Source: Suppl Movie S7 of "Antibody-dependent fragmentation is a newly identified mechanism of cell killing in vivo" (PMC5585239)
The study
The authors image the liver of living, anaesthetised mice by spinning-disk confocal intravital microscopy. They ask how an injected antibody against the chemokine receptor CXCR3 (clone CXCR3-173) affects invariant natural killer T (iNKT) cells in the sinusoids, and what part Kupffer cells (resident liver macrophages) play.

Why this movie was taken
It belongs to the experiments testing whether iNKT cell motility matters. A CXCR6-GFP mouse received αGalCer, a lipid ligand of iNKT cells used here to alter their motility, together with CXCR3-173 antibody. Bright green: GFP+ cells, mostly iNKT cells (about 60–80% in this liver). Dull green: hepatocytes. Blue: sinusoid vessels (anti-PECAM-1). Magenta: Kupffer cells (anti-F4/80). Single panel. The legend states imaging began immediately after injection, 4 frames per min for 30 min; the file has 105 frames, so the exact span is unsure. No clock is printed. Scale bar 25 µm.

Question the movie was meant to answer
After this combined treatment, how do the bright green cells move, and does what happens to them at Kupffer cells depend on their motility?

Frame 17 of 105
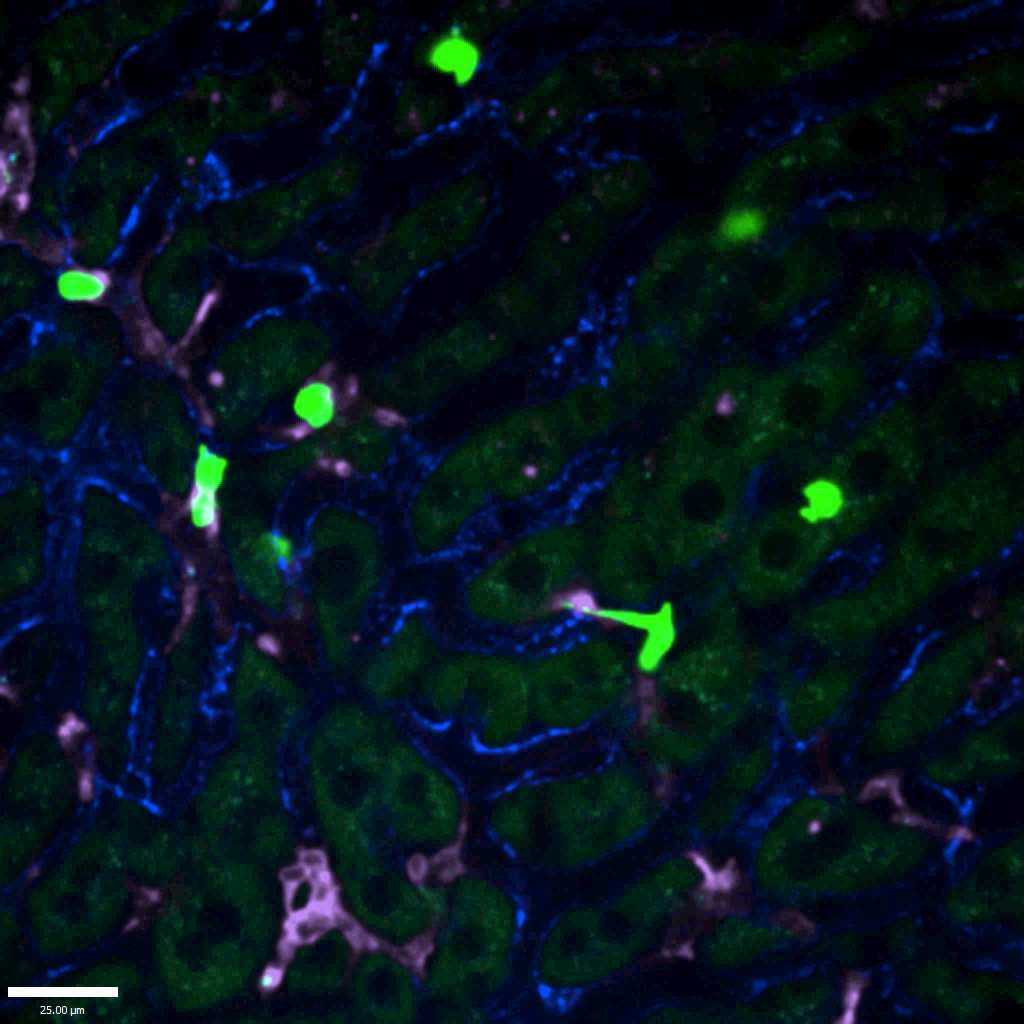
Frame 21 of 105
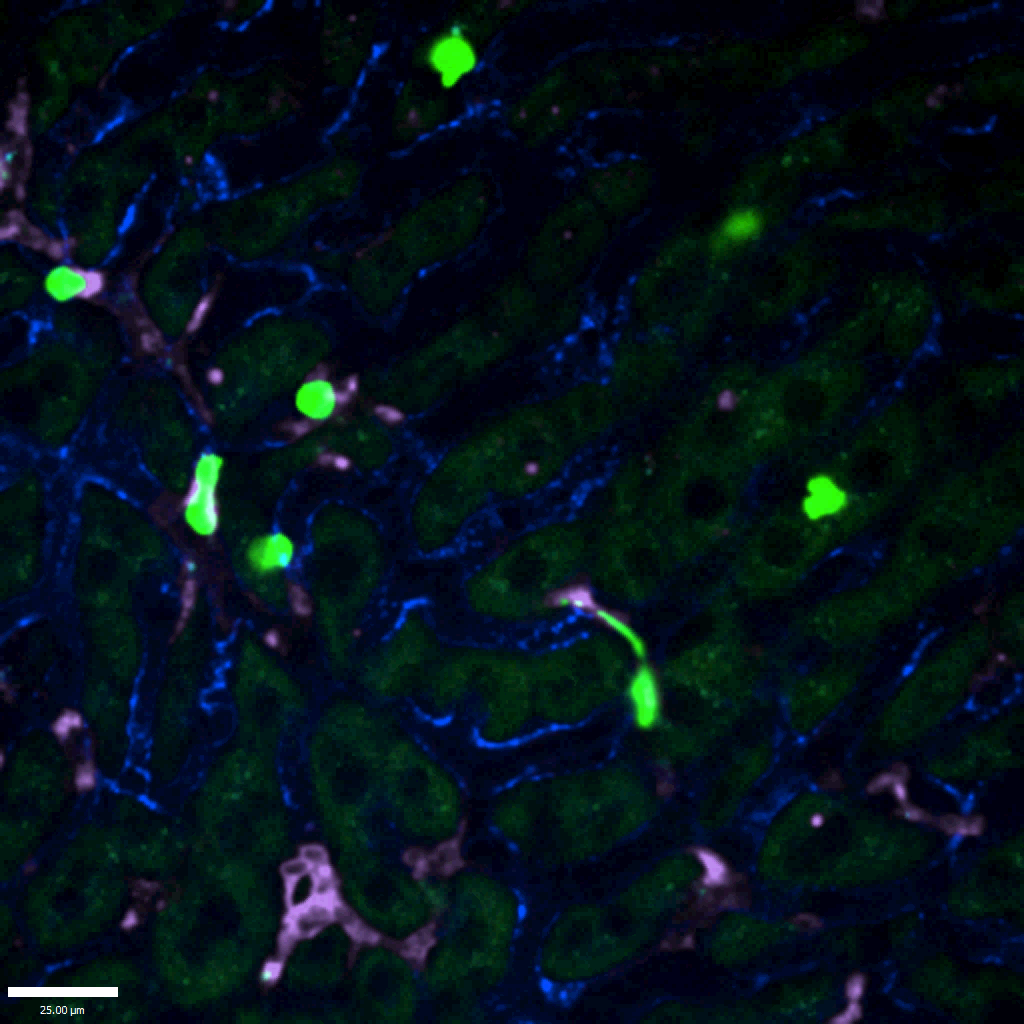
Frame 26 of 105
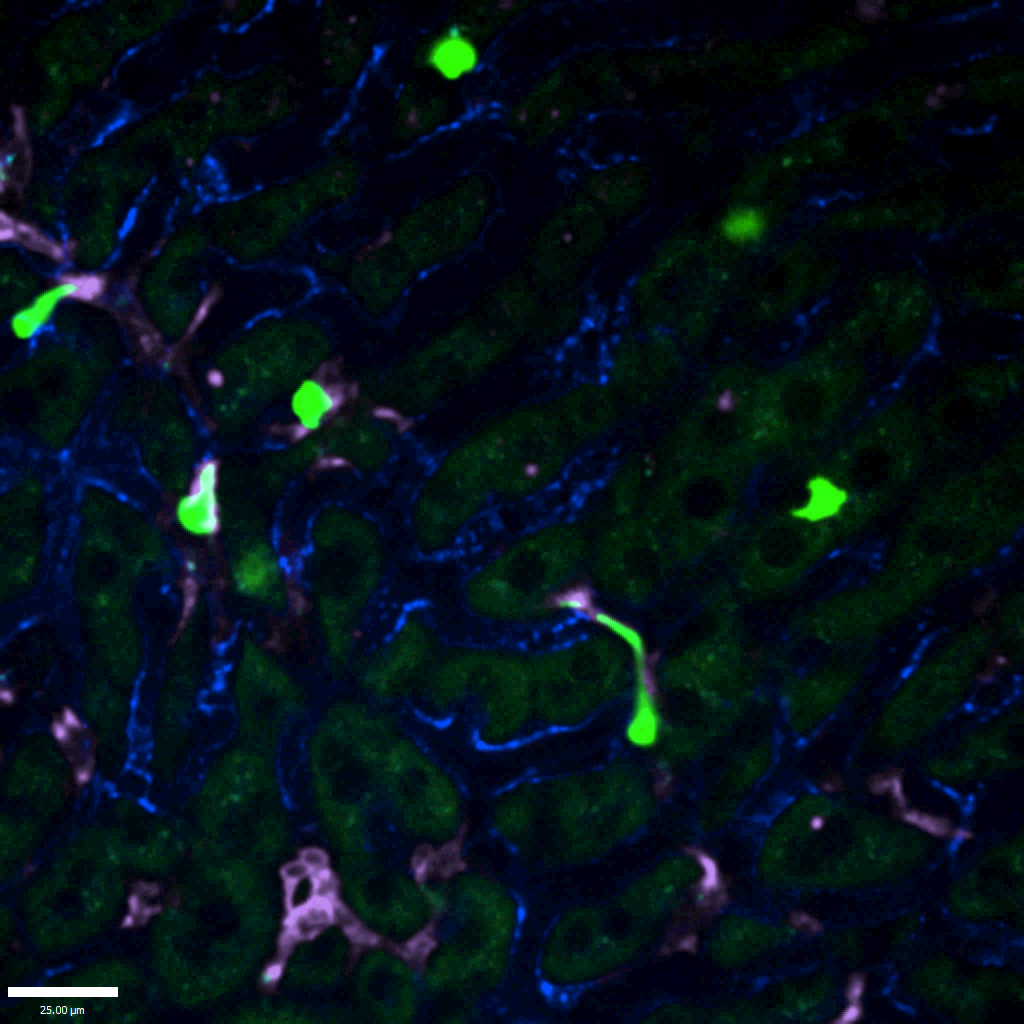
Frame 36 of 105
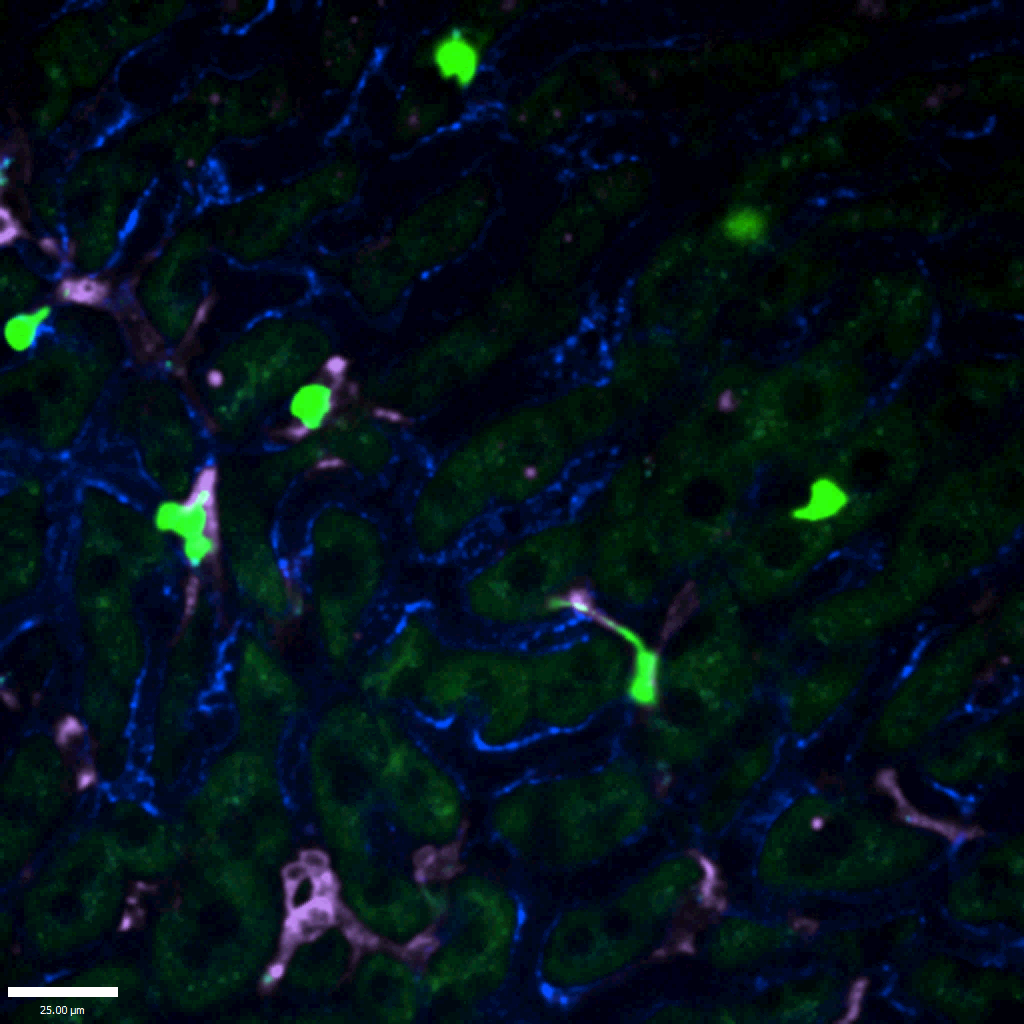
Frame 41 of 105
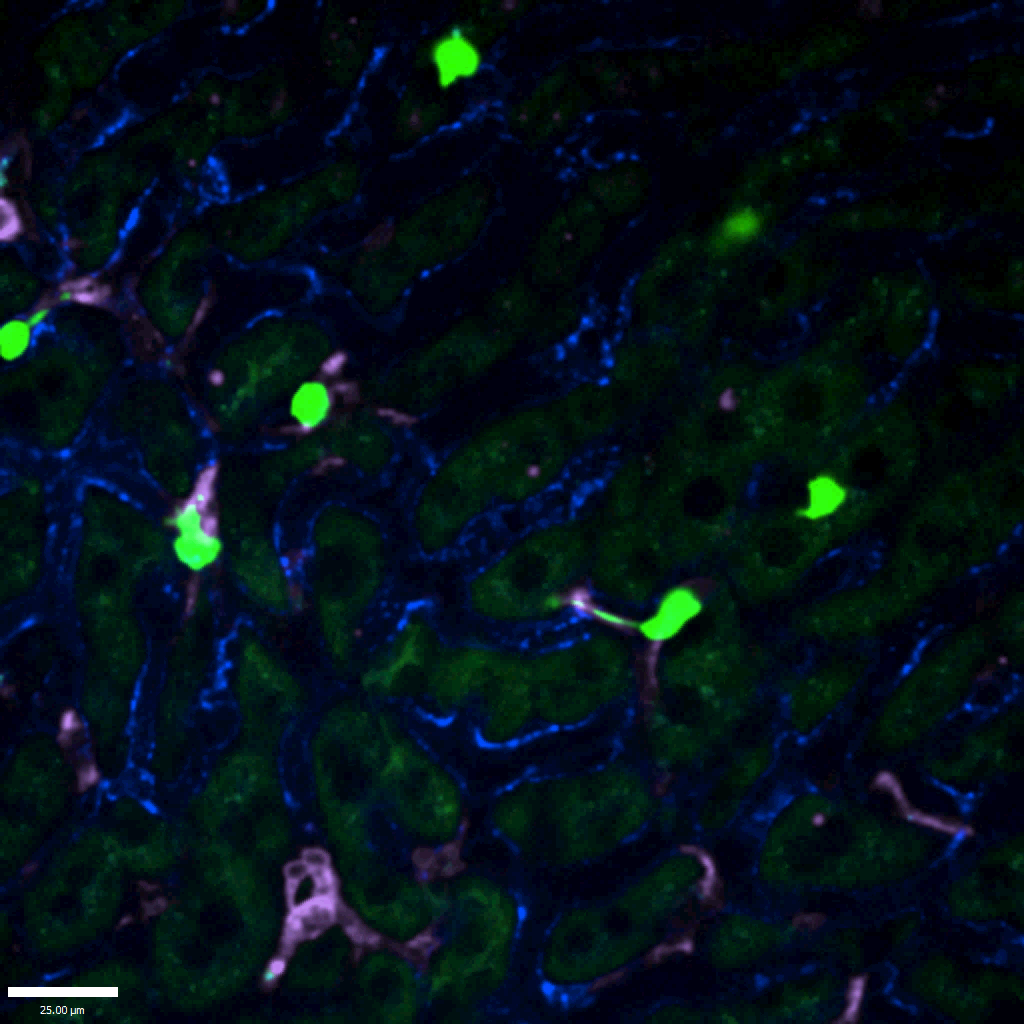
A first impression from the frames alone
A lymphocyte pulls until its rear tears off on a Kupffer cell, then crawls away. Frames: the rear stays on one F4/80+ patch while the body advances, and the tail is drawn into a strand roughly 18 µm long by frame 21. The strand opens gaps around frames 49-51. A bright stub stays on the patch, and the body pulls in its remaining tail and crawls on as a compact oval. Two other cells also leave pieces. Knowledge: trogocytosis is usually described as the macrophage biting. Inference: much of the shearing force here may come from the target's own locomotion against a fixed grip, so the cell in effect amputates its uropod and survives. This bears directly on the motility question. The movie has only a few cells, one plane and no untreated comparison.

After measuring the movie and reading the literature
Crawling lymphocyte tears off its tail on macrophage
In one contact, an antibody-coated lymphocyte held by its rear on a liver macrophage stretches its tail to about 30-40 µm, leaves a piece behind and crawls off, which is what the source paper already reports as its main result.

What this movie cannot test comes first: it measures no force, receptor or viability, so the cause of the tearing is not established here.

The event is real, in one cell. Its rear stays on an F4/80+ patch while the body advances. The patch-to-body path reaches about 40 µm at frame 29, falls to 20 µm as the cell turns back, reaches 40 µm again along another branch, and the strand's green falls to background at frame 50. The first reader's 18 µm at frame 21 is low (about 22). The stub stays; the cell becomes compact and is over 95 µm away by frame 65. Two further cells leave pieces. One crawler passes F4/80+ material with none seen.

It goes with the active antibody. By eye the same occurs in S2, S3 and S4, which are two independent fields since S4 enlarges part of S3, and in neither of two controls, isotype S5 and deglycosylated S8. By measured tail length S3 and S4 (16.2, 15.0 µm) exceed S5 and S8 (5.5, 9.3 µm), but S2 (7.5 µm) does not.

The inference about the target's own crawling is the paper's argument. It reports attachment and stretching of the trailing edge (Fig. 3e), antibody at the tail (Fig. 4f), fragmentation only in crawling cells with αGalCer, citing this movie (Fig. 5e), and calls the process not trogocytic. It also admits that activation, not arrest, might protect. The nearest other paper I opened, PMC3022012, has macrophages capturing the antibody-rich uropod of motile B cells in vitro.

Two details are added. Parting is stepwise: GFP gaps near the patch from about frame 19-20, and a bead returning to the patch from about 28, although early gaps could be partly focus. Second, F4/80 colour lengthens along this tail from 4 to 13-15 µm and shortens after parting, also where green is weak. I tested four more contacts: one is suggestive, two cannot be judged, and S4 is against it, flat at 7 µm while the path grew from 16 to 24 µm. So the claim is held for 1 of 5 contacts, at 0.2.

Force was not shown by speed: the cell moved as fast at times while tethered as after release. 'Survives' means it kept crawling to about frame 78; the paper reports later annexin V staining and depletion.

The finding is sound, but it is the source paper's headline result.

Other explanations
1. Kupffer cell bites or pulls actively. For: bead moves back to the patch, F4/80 colour lengthens along the tail. Against: the patch does not follow the cell; the paper's arrested cells are not fragmented. Sole cause about 15%, contributor about 50%.
2. A second F4/80+ process cuts the strand. For: one lies by it in frames 28-49. Against: it lies about 20-25 µm out, the final low point is about 10 µm out. About 10%.
3. The strand only leaves the focal plane. For: single plane, saturation; some early gaps refill (frames 36-40). Against: stub remains, body over 95 µm away. About 3% for the final break; higher, about 30%, for the early gaps.
4. Ordinary retraction fibres, no antibody. Against: not seen in S5 or S8. About 5%.
5. For the F4/80 extension only: colour bleed, chroma smear or a Kupffer process already lying there. For: compressed 8-bit display, clear in 1 of 5 contacts. Against: present where green is weak and a faint spur without green at frames 47-49. About 35%.

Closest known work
Nearest opened: PMC5585239 (the source), same event, movie and motility conclusion; only measurements are added here. Next: PMC3022012 (opened, searched passages), rituximab gathers at the uropod of motile B cells and macrophages capture that end; in vitro, submicron puncta, no long tether or torn fragment in the passages read. Abstract only: PMC5048169 (anti-CD20, Kupffer phagocytosis in vivo), PMC12716991 (target cortical tension sets trogocytosis or phagocytosis), PMC10431918 and PMC3808352 (neutrophil uropod detachment, no antibody anchor). Left as new: at most the F4/80 extension, clear in 1 of 5 contacts.

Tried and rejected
F4/80 extension as a general feature: anchored cell, reach 3.8 to 14.6 µm (repeat of a check, positive control); upper-left cell 2.7 to 11.4 µm but up and down (4.0 at frame 44, 10.3 at 46); left cell 2.0 to 9.7 µm on a pre-existing process; S4 cell flat at 7.0-7.1 µm in frames 21-24 while the path grew 16 to 24 µm, against it, later values run along other Kupffer cells; S2 path followed a Kupffer arm, not valid. Kept for one contact only, probability lowered from 0.3 to 0.2. No control contact was tested for it.

Speed jump as released tension: 2.25 µm/frame (42-49) to 4.3 (55-66), but 3.9-5.4 µm/frame while tethered at 11-14, 17-22, 40-42: rejected.

S2 tail 7.5 µm is below S8 9.3 µm: tail length alone does not separate all movies. Small-fragment counts rise in the main movie (2.5 to 6-7 per frame) but include edge cells and strand pieces; S3 starts high (4.2) because fragments exist at frame 1.

Method failures: wrong box for the static cell (fixed in 19); tracker lost the thin body in frames 19-33 (replaced by 7); opening-based tail length is low when the strand is broken.

